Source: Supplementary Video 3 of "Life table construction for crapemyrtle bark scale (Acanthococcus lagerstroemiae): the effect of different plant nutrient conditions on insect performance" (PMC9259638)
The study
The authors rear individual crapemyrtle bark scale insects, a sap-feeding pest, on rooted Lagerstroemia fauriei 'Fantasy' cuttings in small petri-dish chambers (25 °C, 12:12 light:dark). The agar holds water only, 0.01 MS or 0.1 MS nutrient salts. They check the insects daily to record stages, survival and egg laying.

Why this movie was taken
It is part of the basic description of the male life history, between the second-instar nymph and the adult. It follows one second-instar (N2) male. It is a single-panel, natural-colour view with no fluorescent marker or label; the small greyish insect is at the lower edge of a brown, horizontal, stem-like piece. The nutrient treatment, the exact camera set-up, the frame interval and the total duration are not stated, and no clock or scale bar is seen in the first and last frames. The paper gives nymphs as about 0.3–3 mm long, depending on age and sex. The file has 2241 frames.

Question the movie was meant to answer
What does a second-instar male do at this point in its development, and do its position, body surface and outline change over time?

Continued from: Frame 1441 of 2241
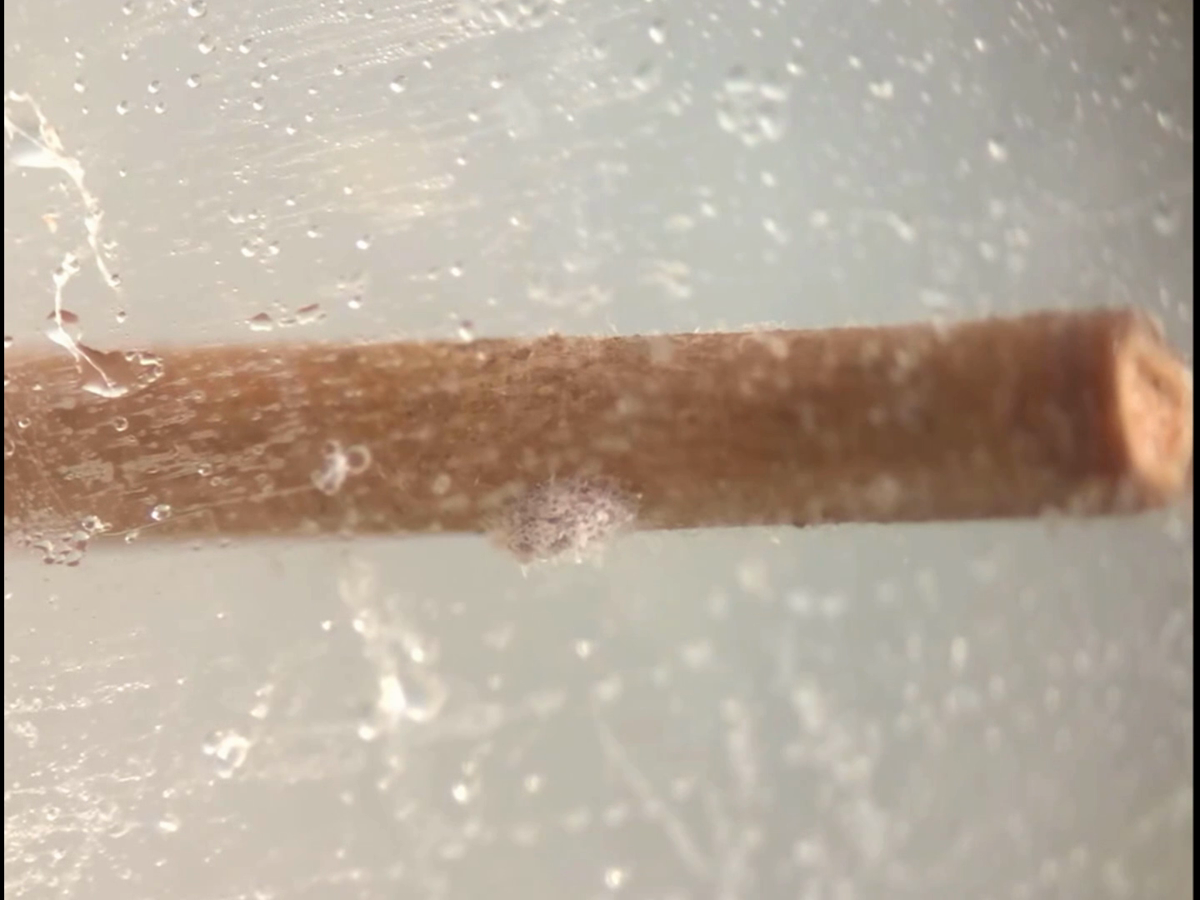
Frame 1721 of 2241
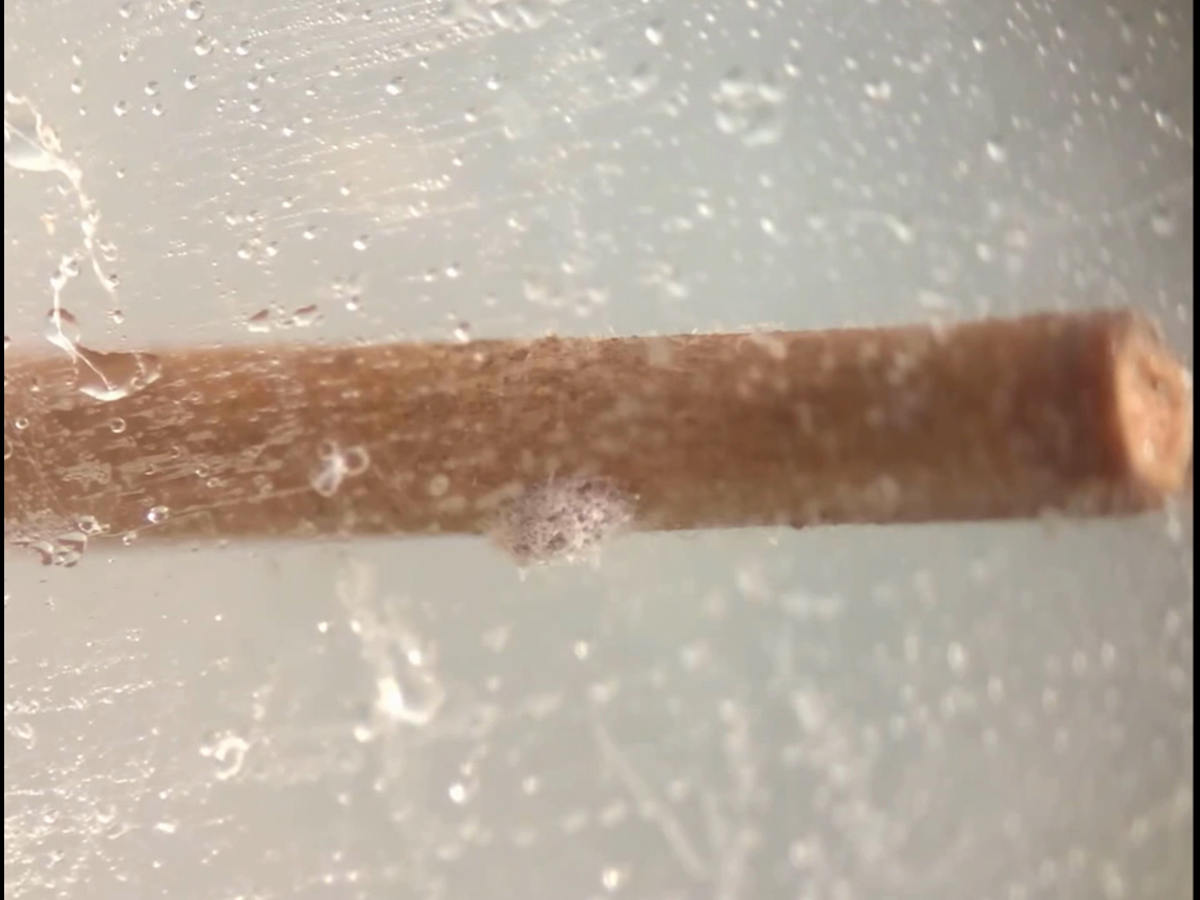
The male spends most of this stretch nearly still while his felt fills a little more, and then starts another bout of movement in the last fifty frames or so. To about frame 1650 the pits over his back grow slightly fewer and fainter, and the felt on his stem-facing flank becomes paler and more even. As he begins to move again, from about frame 1670, the pits shift between frames and the two dark windows on his free side become clearer, so the back ends a little more open than it was a hundred frames earlier. The felt as a whole is not paler than at the start of the interval.

Sac building therefore appears to have slowed compared with the earlier merging of loops and spread of the halo, and it is not a steady closing: thin places on the free side can darken again, probably because his body shifts or presses beneath them rather than because wax is lost. His ducts may be secreting less, or thread may be going in beneath the felt, out of sight. No shed skin is visible at either end, so nothing here shows a molt to the prepupa, and his stylets remain hidden.

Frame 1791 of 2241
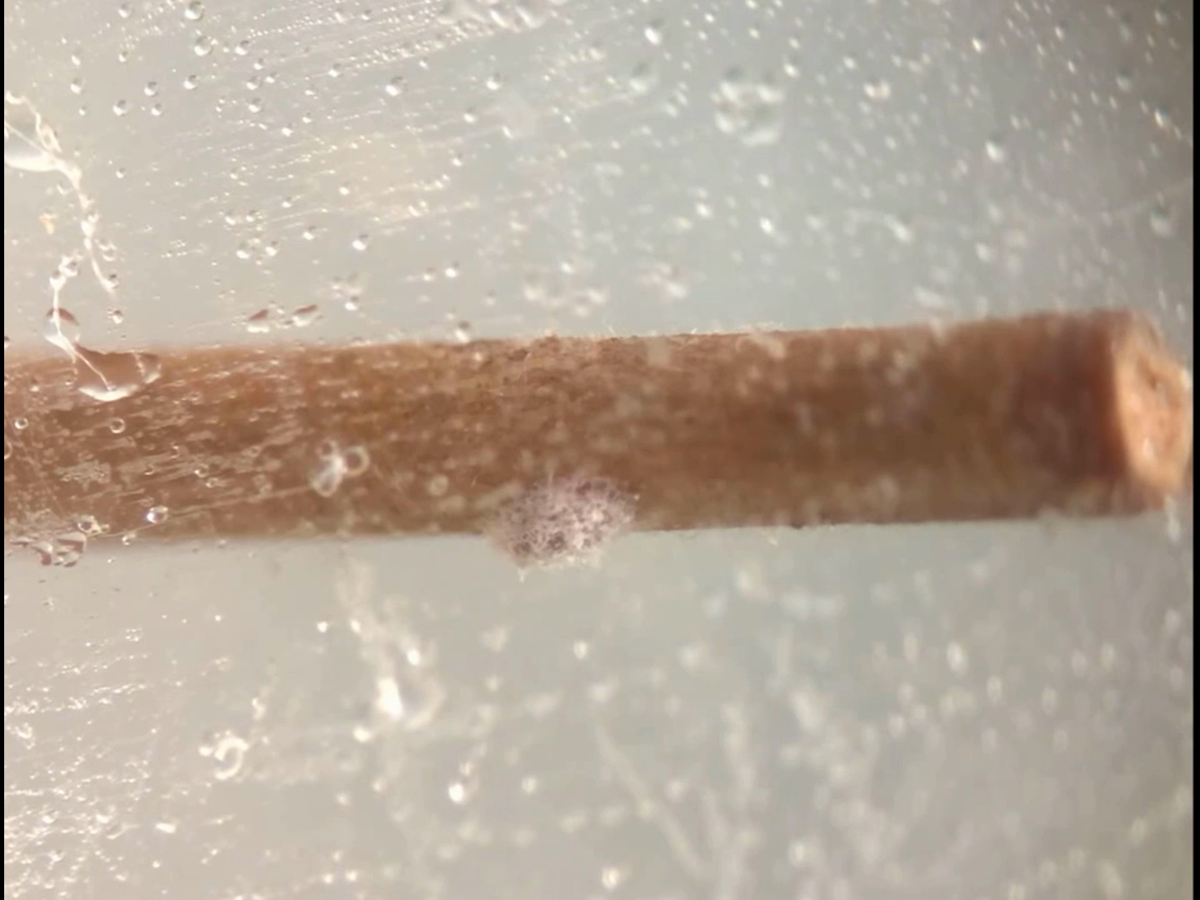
The male keeps moving beneath his felt throughout this interval, though he stays at his site and his cover shows no gain. The pits and the two dark windows on his free side keep their arrangement but shift in and out by about 2% of his body length from frame to frame, most toward the end farther from the cut, while the bark holds still. The window nearest that end darkens and spreads at times and then fades, as if the body were pressing toward the felt and away from it. The short threads along his free side reach no farther.

The movement now shows mainly at one end and less near the cut, which would fit a felt that has stiffened or been fixed to the bark there, or a body that flexes mostly at one end. It could help pack thread into the cover or loosen the old cuticle before a molt; the frames do not tell which. Nothing tears or protrudes from either end, so there is no outward sign of a molt or of him leaving, and his stylets remain hidden.

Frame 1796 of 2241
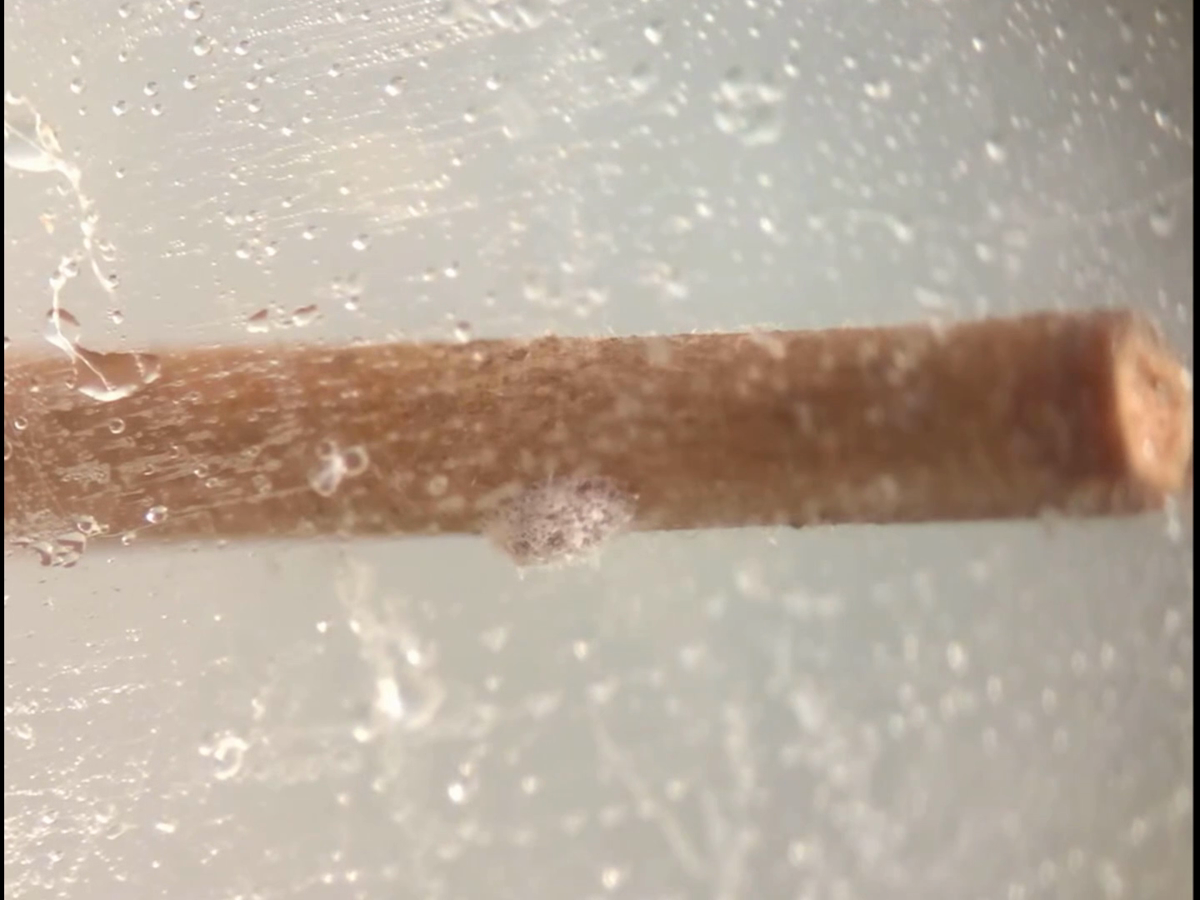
The male is still stirring under his felt, and his cover does not measurably change over these few frames. The felt meets the bark at the same places relative to the bump on the stem edge, and the same small pits and two dark windows remain, but they sit very slightly differently from one frame to the next while the stem does not shift. The softer look of the fringe and pits is close to the limit of detail and shows neither wax lost nor gaps newly filled.

This belongs to the bout already under way and does not strengthen or weaken the slowing of sac building suggested earlier. The felt does not part at either end, so nothing outward points to a molt, and his stylets stay hidden.

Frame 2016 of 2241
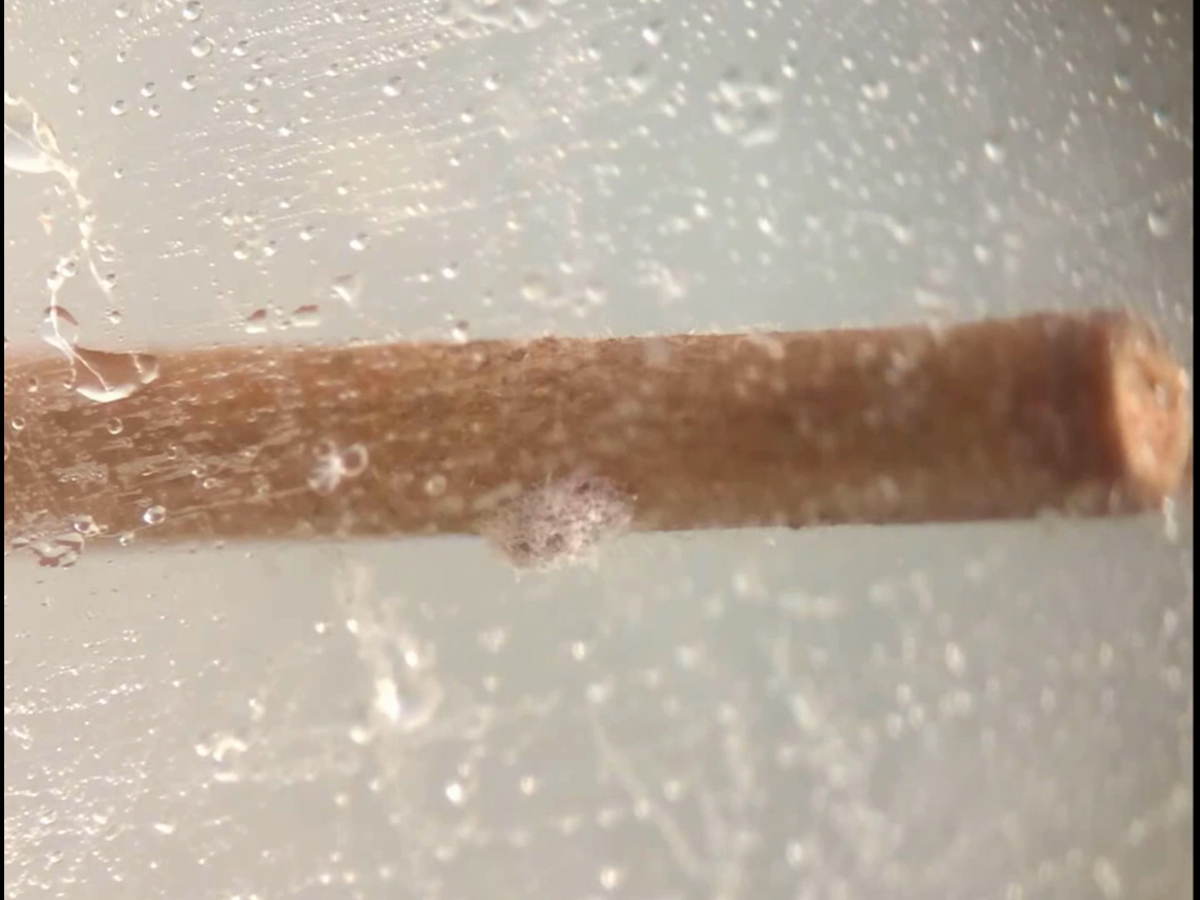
The male's bout of movement winds down, ending by about frame 1930, and his cover shows almost no further gain. While he moves, the two dark windows on his free side open and fade and the pits nearby shift in and out; afterwards he is nearly still to the end of the interval. The felt looks slightly paler, but the stem brightens to match, so this is not evidence of new wax. Pits toward the cut end and the middle of his back are at most a little fainter, while the windows on the free side are as dark as before. His length and angle on the bark hold.

This fits the slowing suggested earlier: ducts may still be adding a little thread beneath the felt, or may have nearly stopped. The thinnest places lie on the free side, toward the end farther from the cut, which is also where his movements show most, so repeated flexing may keep the felt open there, or fewer ducts may serve it. No shed skin or parting of the felt appears at either end, so a molt remains unshown and his stylets hidden.

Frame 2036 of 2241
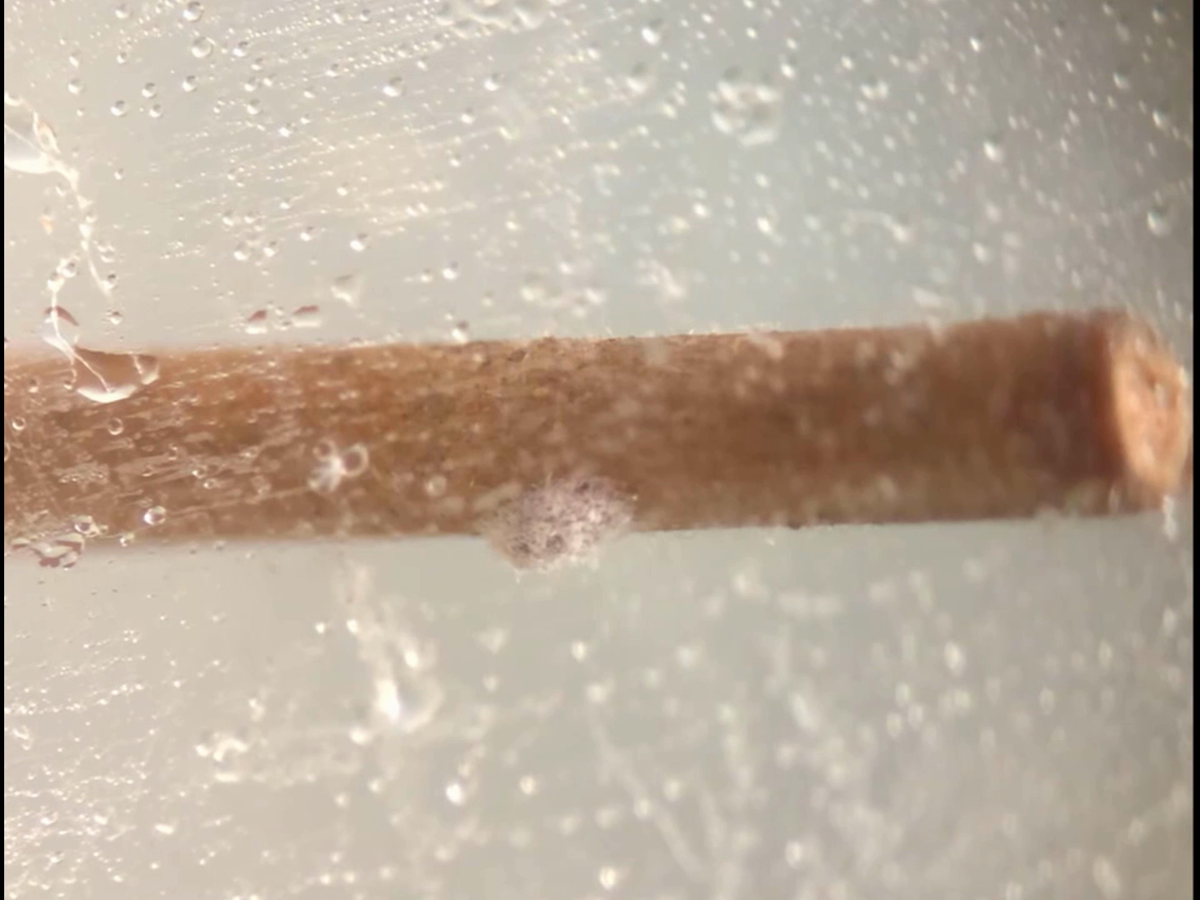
The male rests under his felt, and neither his place nor his cover measurably changes over this short interval. The felt meets the bark at the same places, the pits and the two dark windows on his free side persist, and the free-side fringe reaches no farther. The lighting varies across the stem and chamber, so small differences in the felt's tone do not show new wax.

This is part of the quiet spell that followed his last bout of movement, and any motion beneath the felt is too small to show. Ducts adding a little thread out of sight and ducts that have paused would look the same here. The felt neither bulges nor parts, and a molt or withdrawal of his stylets remains unseen.

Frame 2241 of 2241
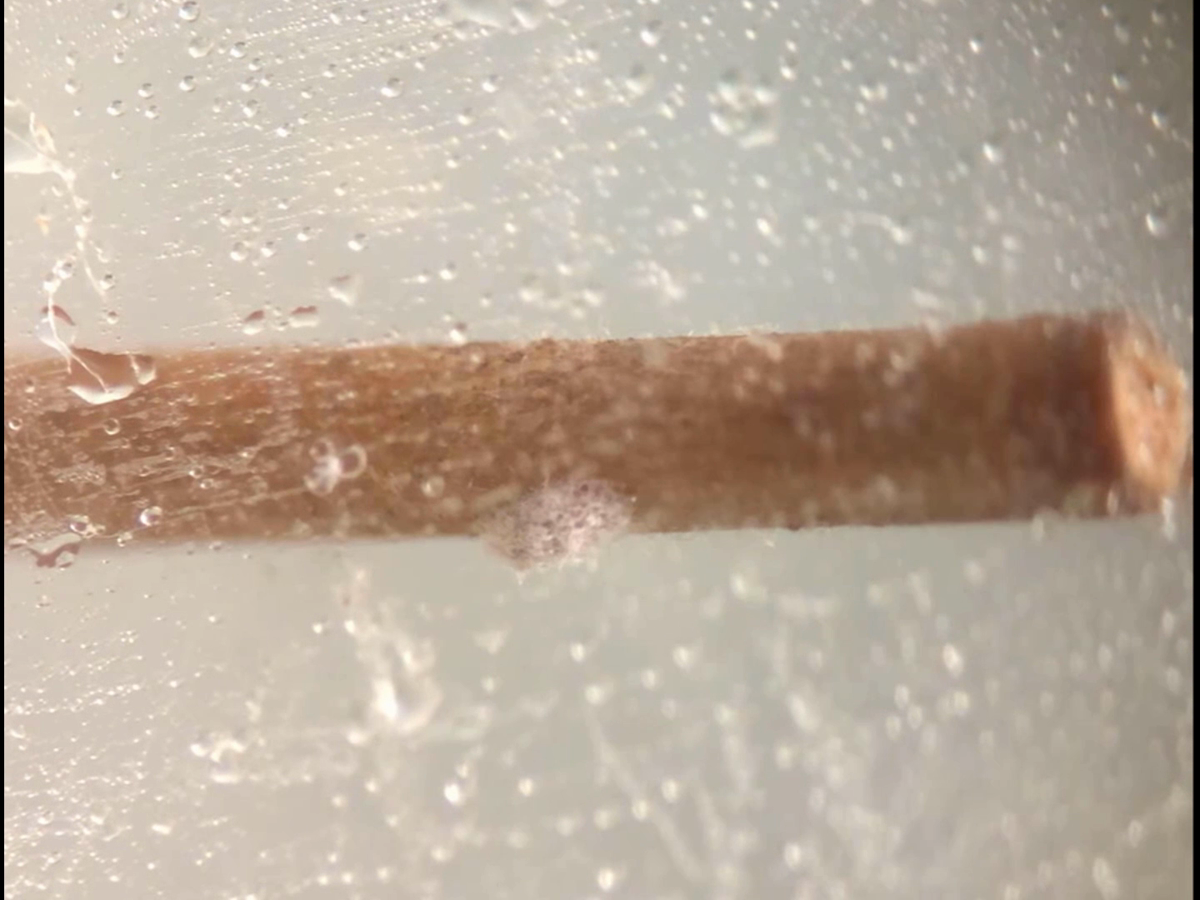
The male ends the movie at the same site, having begun another, weaker spell of movement near frame 2085, and his felt fills in a little more. The dark pits and the two windows fade, mainly on his free side and toward the end farther from the cut, while finer pits persist nearer the stem and the cut end. The whole felt also looks paler, but the stem brightens about as much, so the fading of the pits is the better evidence of wax; bark detail stays as sharp, so defocus is unlikely. Since movement had darkened these windows earlier, a shift of his body away from the felt could also contribute.

Across the movie, then, a settled male turns from a nymph with dark cuticle showing between loose threads into one mostly hidden by felt. The felt spreads first along the bark beside him, then thickens over his back, while he rocks in place in bouts separated by rest. This strongly suggests sac building by many wax ducts, a preparation for the prepupa. The sac is not visibly sealed, and no shed skin, molt or withdrawal of the stylets is seen, so when he stopped feeding remains unknown.

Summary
In scale insects generally, gland cells beneath the cuticle supply wax that pores and tubular ducts extrude as threads, which tangle into felt. Before molting to a prepupa, the second-instar male usually secretes a cover, cocoon-like in felt scales [PMC3890662]; in this species prepupa and pupa are non-feeding and completely enclosed in white sacs [PMC5198226]. The study's own caption says this male is forming the male sac. Real time is unstated, so only frame numbers can be given.

At frame 1 the male lies exposed on a cut shoot, with dark cuticle between loose, curled strands. By frame 505 a mesh has spread over the bark on his stem-facing side while his back stays open. By 836 the loops on his back are a finer mesh; by 1116 the felt reaches farther toward the cut end; by about 1396 it has become a pitted felt. Later gains are slight and uneven, with a last fading of the pits toward 2241. He never walks or turns, but he is not still: he rocks in place in bouts, at about frames 250–410, 555–670, 940–1110, 1315–1400 and 1670–1930, and more weakly from 2085. No molt is seen.

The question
The movie answers this partly. Position: he stays at one site on the stem from frame 1 to 2241, but in the bouts his surface shifts by about 2–3% of body length, most at the end farther from the cut, while the stem beside him does not. That end also eases slowly outward and back by a similar amount. Surface: it changes from dark cuticle under loose threads (frame 1) through a fine mesh (836) to pitted felt over most of him (1396, 2241). Outline: it becomes wider and fuzzier, first toward the bark (by 505), then toward the cut end and free side (by about 1116), most likely because wax accumulates, not because the body grows. The movie does not show single threads being extruded, a sealed sac, a molt or the end of feeding, and cannot give a rate in hours.

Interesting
1. He works in bouts, starting about 300–400 frames apart with rest between. The rocking may help place and pack wax, or may belong to stylet withdrawal, preparation for the molt or a response to light. Sure of the bouts, unsure of their purpose. Test: film with a clock and known lighting, and compare males with feeding second-instar nymphs.

2. The felt spreads along the bark before it closes over the back. Marginal ducts may act first and fix the cover down, or threads may simply collect in the angle with the stem. Fairly sure of the order, unsure of the cause. Test: map ducts by electron microscopy and film single threads at high magnification.

3. Closing is not steady: after filling to about frame 1650, dark windows on the free side show again during the next bout and fade by the end. The body may press against thin felt, or flexing may part it. Moderate confidence; it is one animal. Test: film several males from several angles and image felt thickness over time.

